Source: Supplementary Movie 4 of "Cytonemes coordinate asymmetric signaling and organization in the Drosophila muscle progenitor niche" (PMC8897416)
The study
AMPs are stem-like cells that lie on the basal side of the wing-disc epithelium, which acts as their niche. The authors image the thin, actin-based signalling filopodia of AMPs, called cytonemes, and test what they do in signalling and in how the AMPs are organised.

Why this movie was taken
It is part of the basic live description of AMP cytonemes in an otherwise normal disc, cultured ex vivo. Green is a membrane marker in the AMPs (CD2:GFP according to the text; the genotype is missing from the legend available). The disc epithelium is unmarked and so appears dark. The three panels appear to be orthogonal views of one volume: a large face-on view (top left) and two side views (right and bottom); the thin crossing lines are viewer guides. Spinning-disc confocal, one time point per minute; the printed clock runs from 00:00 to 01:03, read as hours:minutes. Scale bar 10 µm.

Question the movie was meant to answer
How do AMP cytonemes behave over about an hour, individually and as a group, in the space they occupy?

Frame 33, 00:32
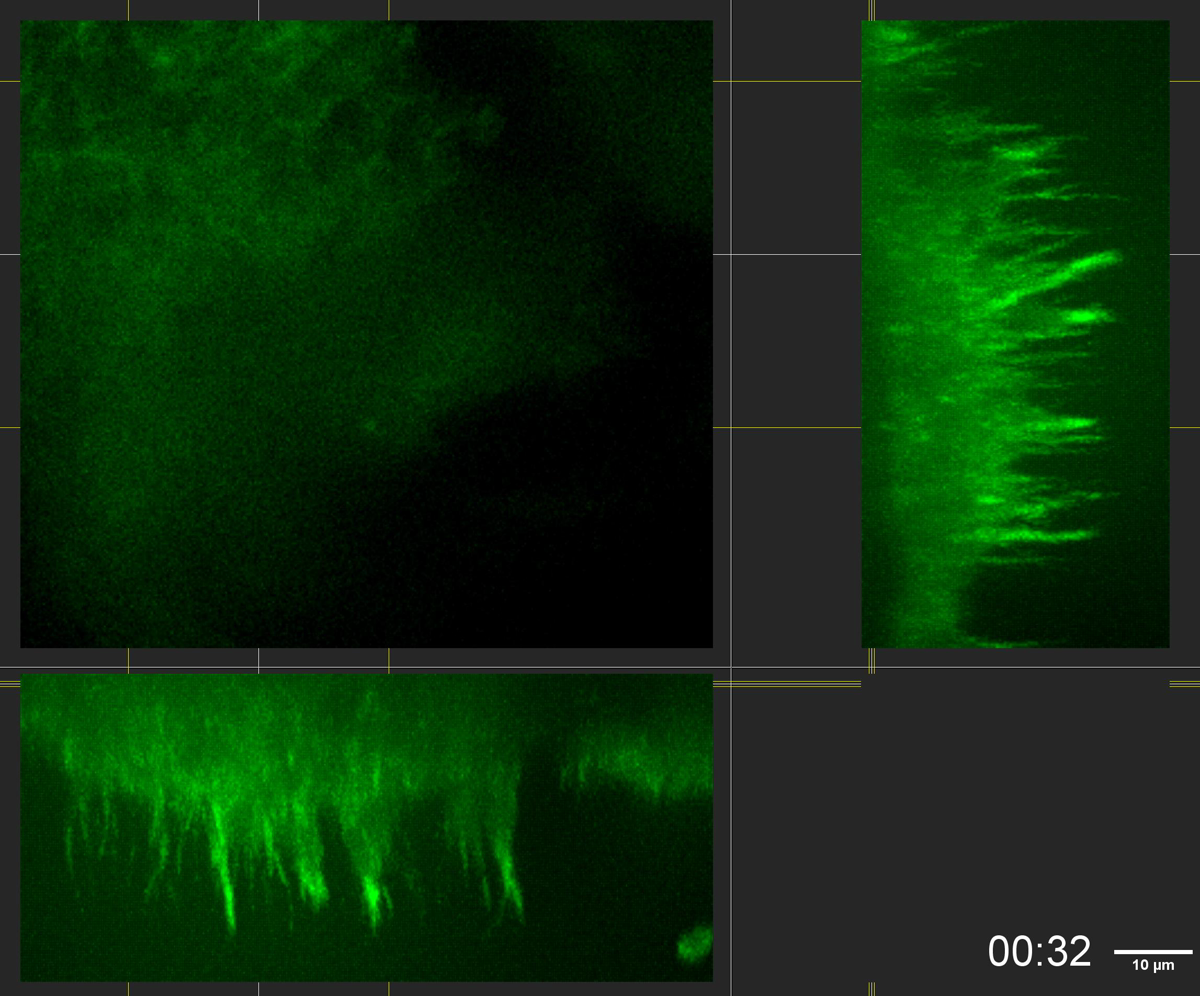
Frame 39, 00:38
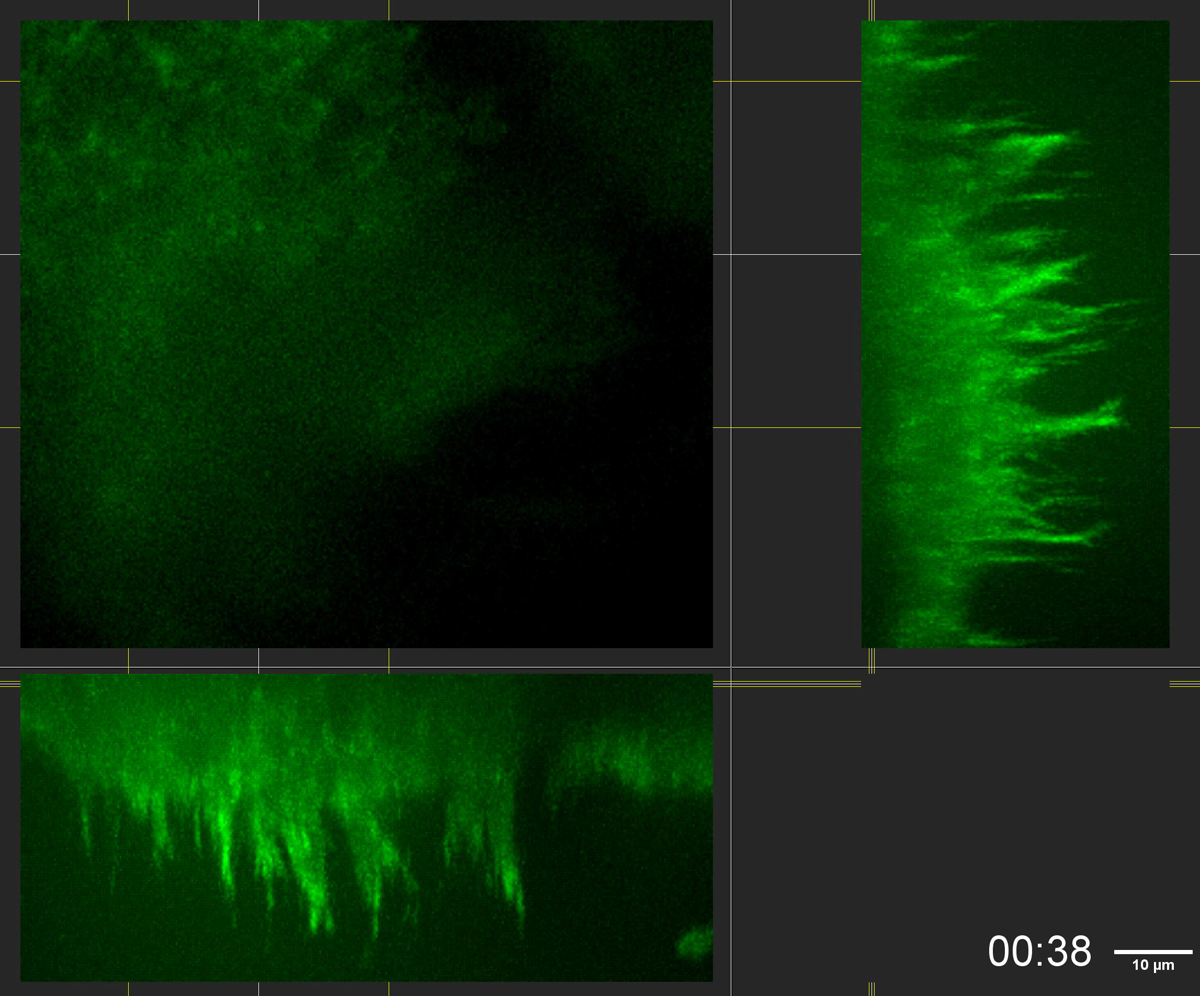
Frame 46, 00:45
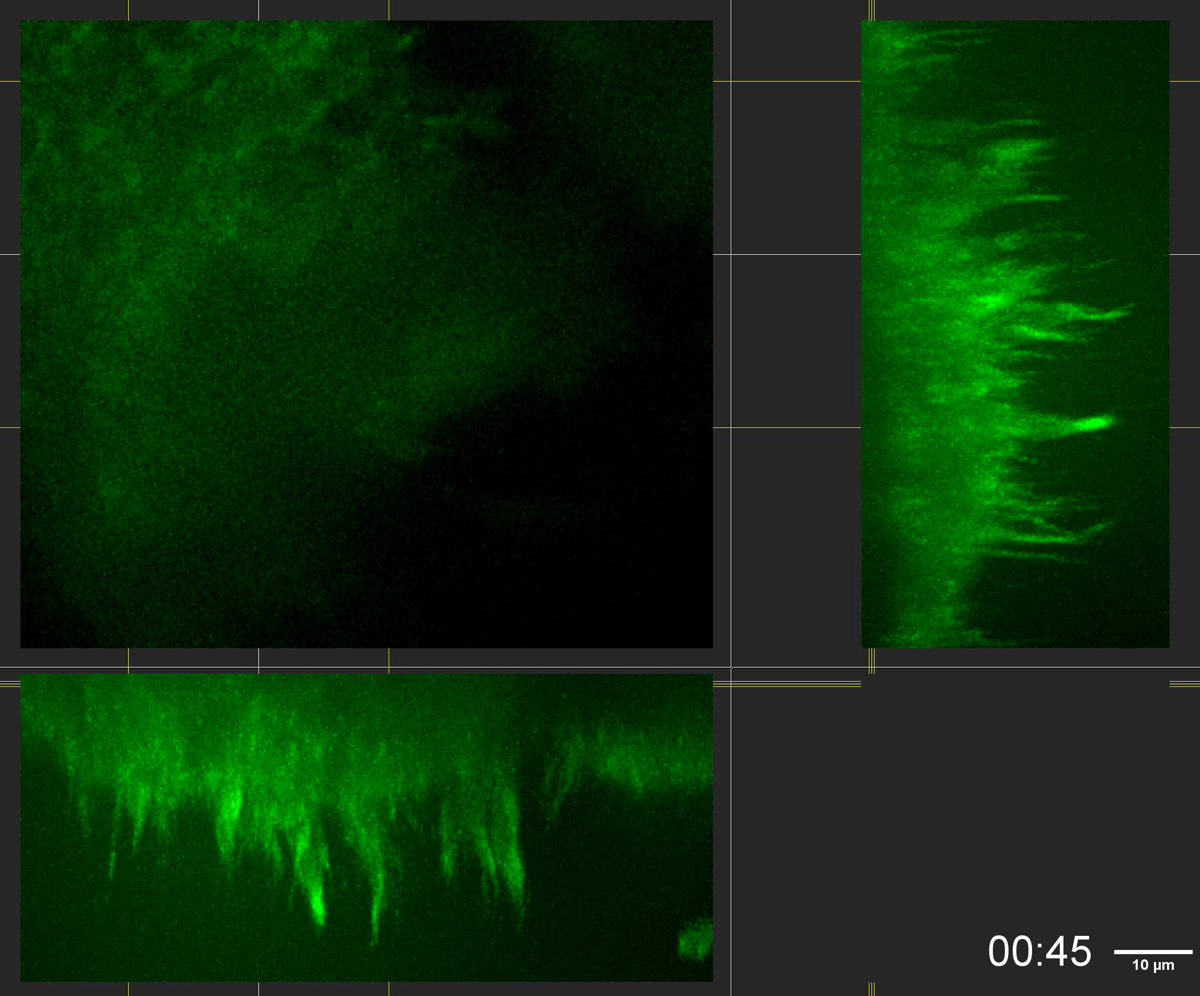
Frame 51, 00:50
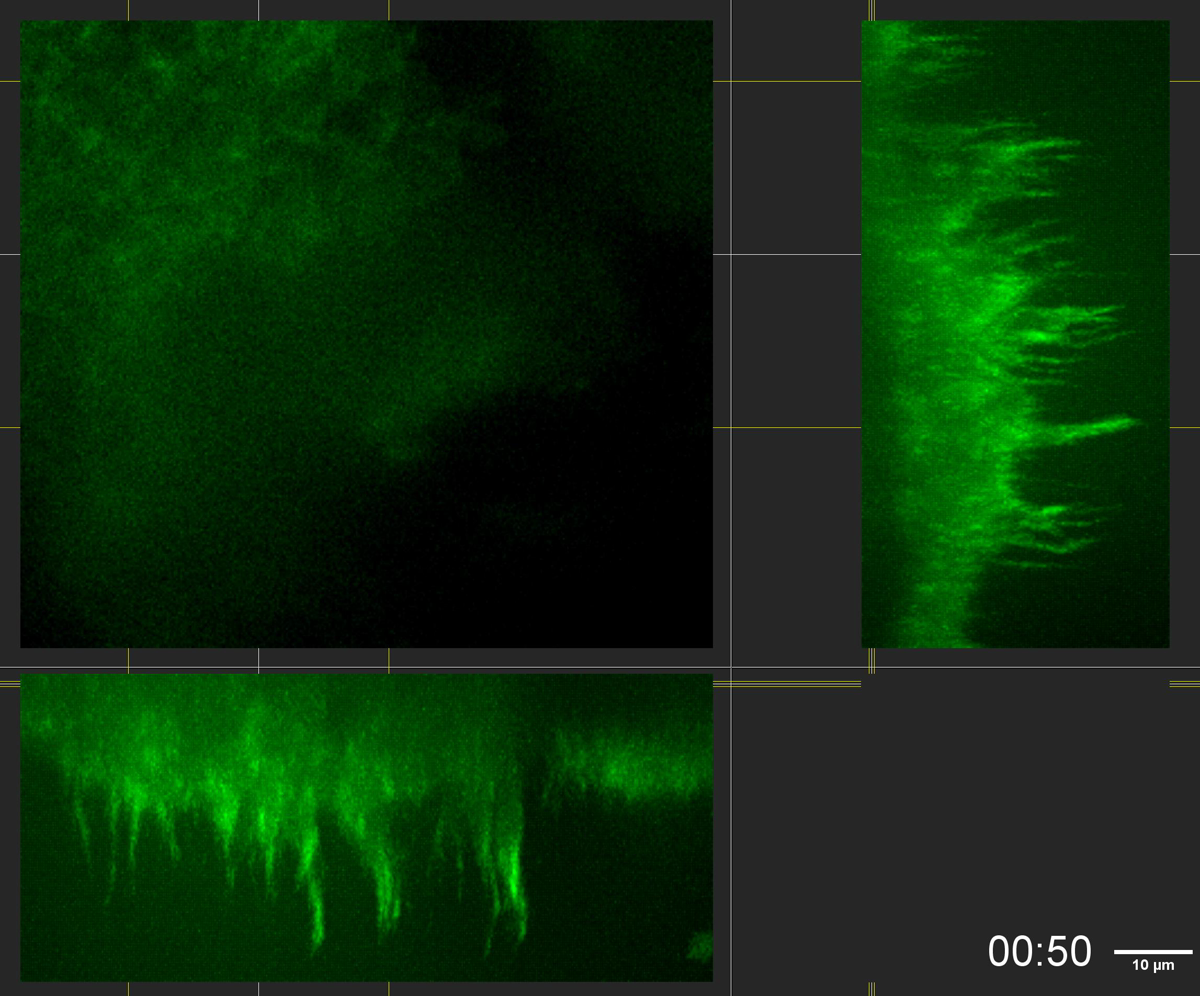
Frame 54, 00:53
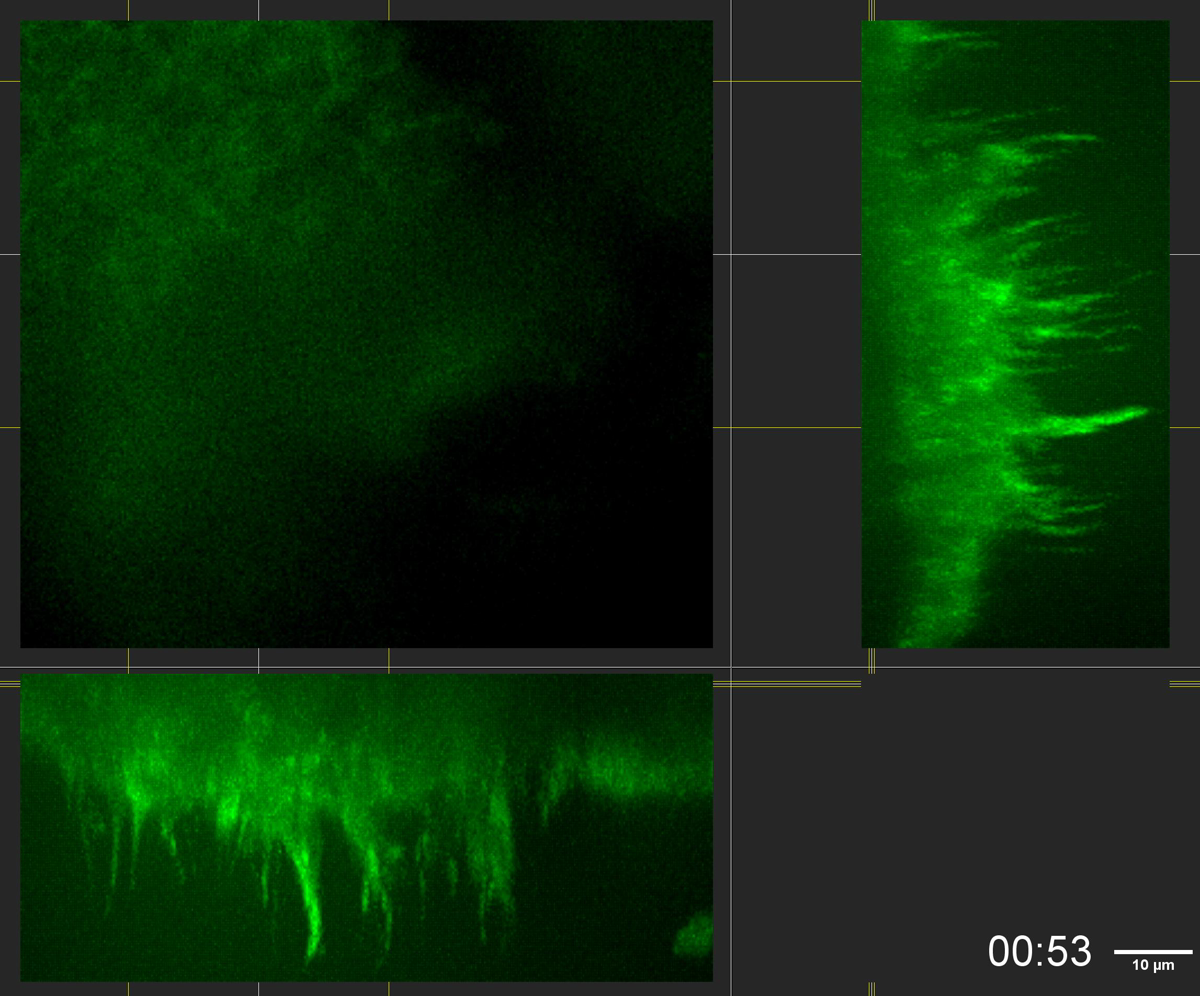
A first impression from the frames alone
One lasting projection repeatedly switches between a blunt bright end, an even shaft and a forked end. The projection forms about 00:32 and shows a small terminal fork around 00:36-00:39. By 00:45-00:46 it has a bright, blunt end on a dimmer shaft. It is an evenly bright rod by 00:50-00:53, a clear fork in the lower view at 00:54-00:55, blunt again at 01:01 and two-pronged at 01:03. The site outlives each tip state. Inference: several cytonemes share a long-lived track, and their tips converge and part in rounds of roughly 15-20 minutes, possibly docking and releasing at one epithelial spot. About two rounds are visible, so periodicity is not established. A single branched cytoneme remains possible.

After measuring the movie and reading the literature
Two muscle-progenitor filaments draw into one thick rod
At one place in one fly wing disc, two neighbouring filaments from muscle progenitors drew together into one thick rod whose end later split again, but the film shows no regular rhythm and cannot tell whether they came from different cells or attached to a shared spot.

Adult muscle progenitors send cytonemes between the cells of the wing-disc epithelium. The first reader saw one projection alternate between blunt, even and forked ends, and suggested cytonemes docking and releasing in rounds. Limits first: this is one rod in one disc; no rhythm is found (p = 0.41); and docking and parent cells cannot be tested, because the epithelium is unmarked and all progenitors share one colour.

The shape changes are real. The rod in the side view and the tooth below are one structure: tip depths agree with rho 0.97. In the side view, two ridges about 2 um apart drew together and were one by frame 38. The added brightness across the site was kept through this change in both views (2132 to 2040; 2161 to 2244), which argues for convergence rather than loss of one filament. Two tips were still seen in both views at frames 38-39, one in both at all 13 frames from 45 to 57, and two in both again at frame 64. The fork at 55-57 is resolved only in the lower view.

Some results count against a simple lasting bundle. As the rod lengthened (frames 50-53), the added brightness fell to roughly 60-80% of its merged value. One filament may have withdrawn, so joint lengthening is not shown. The two bright, blunt episodes differ little in position: their distance from the tip overlaps. Their pixels are saturated, so overlap and membrane build-up cannot be separated. A scan for two ridges becoming one finds the rod in the side view but not in the lower view, and flags six other unverified projected sites. Neither of the two other time-lapse movies shows a merge; in Movie 2, also shown as Fig. 2H, two become one because one retracts.

A small, changing bundle remains the best explanation (0.65). One thick branching process (0.20) and overlap in projection (0.12) remain possible; drift and lamp changes do not account for it.

The paper already calls this movie dynamic niche-sharing, and its fixed sections show several cytonemes in one gap. Cytonemes from other tissues repeatedly meet and part. What is left is a single live instance of two progenitor filaments converging at one site. It is a modest addition that would need sparse two-colour labelling and an epithelial marker to become a finding.

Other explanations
1. One thick process or AMP foot that branches and resorbs: about 0.20. For: one shaft for 13 frames in both views; brightness 5 times an ordinary ridge would suit a thick process; Movie 2 shows a two-pronged extension and thickening on shortening. Against: two separate ridges before frame 38 with conserved sum. A single label cannot exclude a common base.
2. Projection overlap without association: about 0.12. For: both side views are thick projections; the face-on view does not resolve the rod. Against: one tip at the same depth in two orthogonal views for 13 consecutive frames.
3. Docking and releasing at one epithelial spot in 15-20 min rounds: about 0.03. For: contacts at adherens junctions in fixed discs. Against: p = 0.41 for recurrence; no marker; the tip moves 4.5 um.
4. Drift, lamp change or splice: under 0.02.
Bright mass: overlap, membrane pile-up during shortening and display saturation cannot be separated; coiling (PMC8960877) is not resolved.

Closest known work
Nearest: PMC8897416 (opened; source paper). Same: AMP cytonemes turn over, and several occupy one intercellular gap in fixed discs. Different: no live account of two filaments converging at one site. That single event is all that is left as new.
PMC9203819 (opened, passages): repeated contact association-dissociation of cytonemes from the air-sac primordium and disc source; opposing rather than parallel AMP cytonemes.
PMC5478281 (opened, passages): axon shafts zip and unzip by adhesion against tension; cultured neurons.
PMC8960877 (opened, passages): filopodia twist, buckle, coil and shorten; possible cause of bright masses, not shown here.
PMC4423120 (opened, passages): dynamic myoblast cytonemes carrying signals; no merging in the passages read.
PMC7296148 (abstract only): filopodia drift sideways and collide.

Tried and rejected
Periodicity: rejected. Length versus tip brightness: not significant (rho -0.27, p = 0.14; -0.13, p = 0.49), though tips are narrower when longer (rho -0.66, -0.46). My earlier statements that the late blunt state is clearly different and that the filaments lengthen together are withdrawn. A ridge tracker found no merge anywhere, including the rod, so it failed its positive control and is not used. The replacement scan finds the rod in the right view but misses it in the lower view; its other sites are unverified. Lateral wobble is shared with neighbours and treated as tissue drift. The first projection test used too narrow an offset range. Two scripts failed and were corrected.

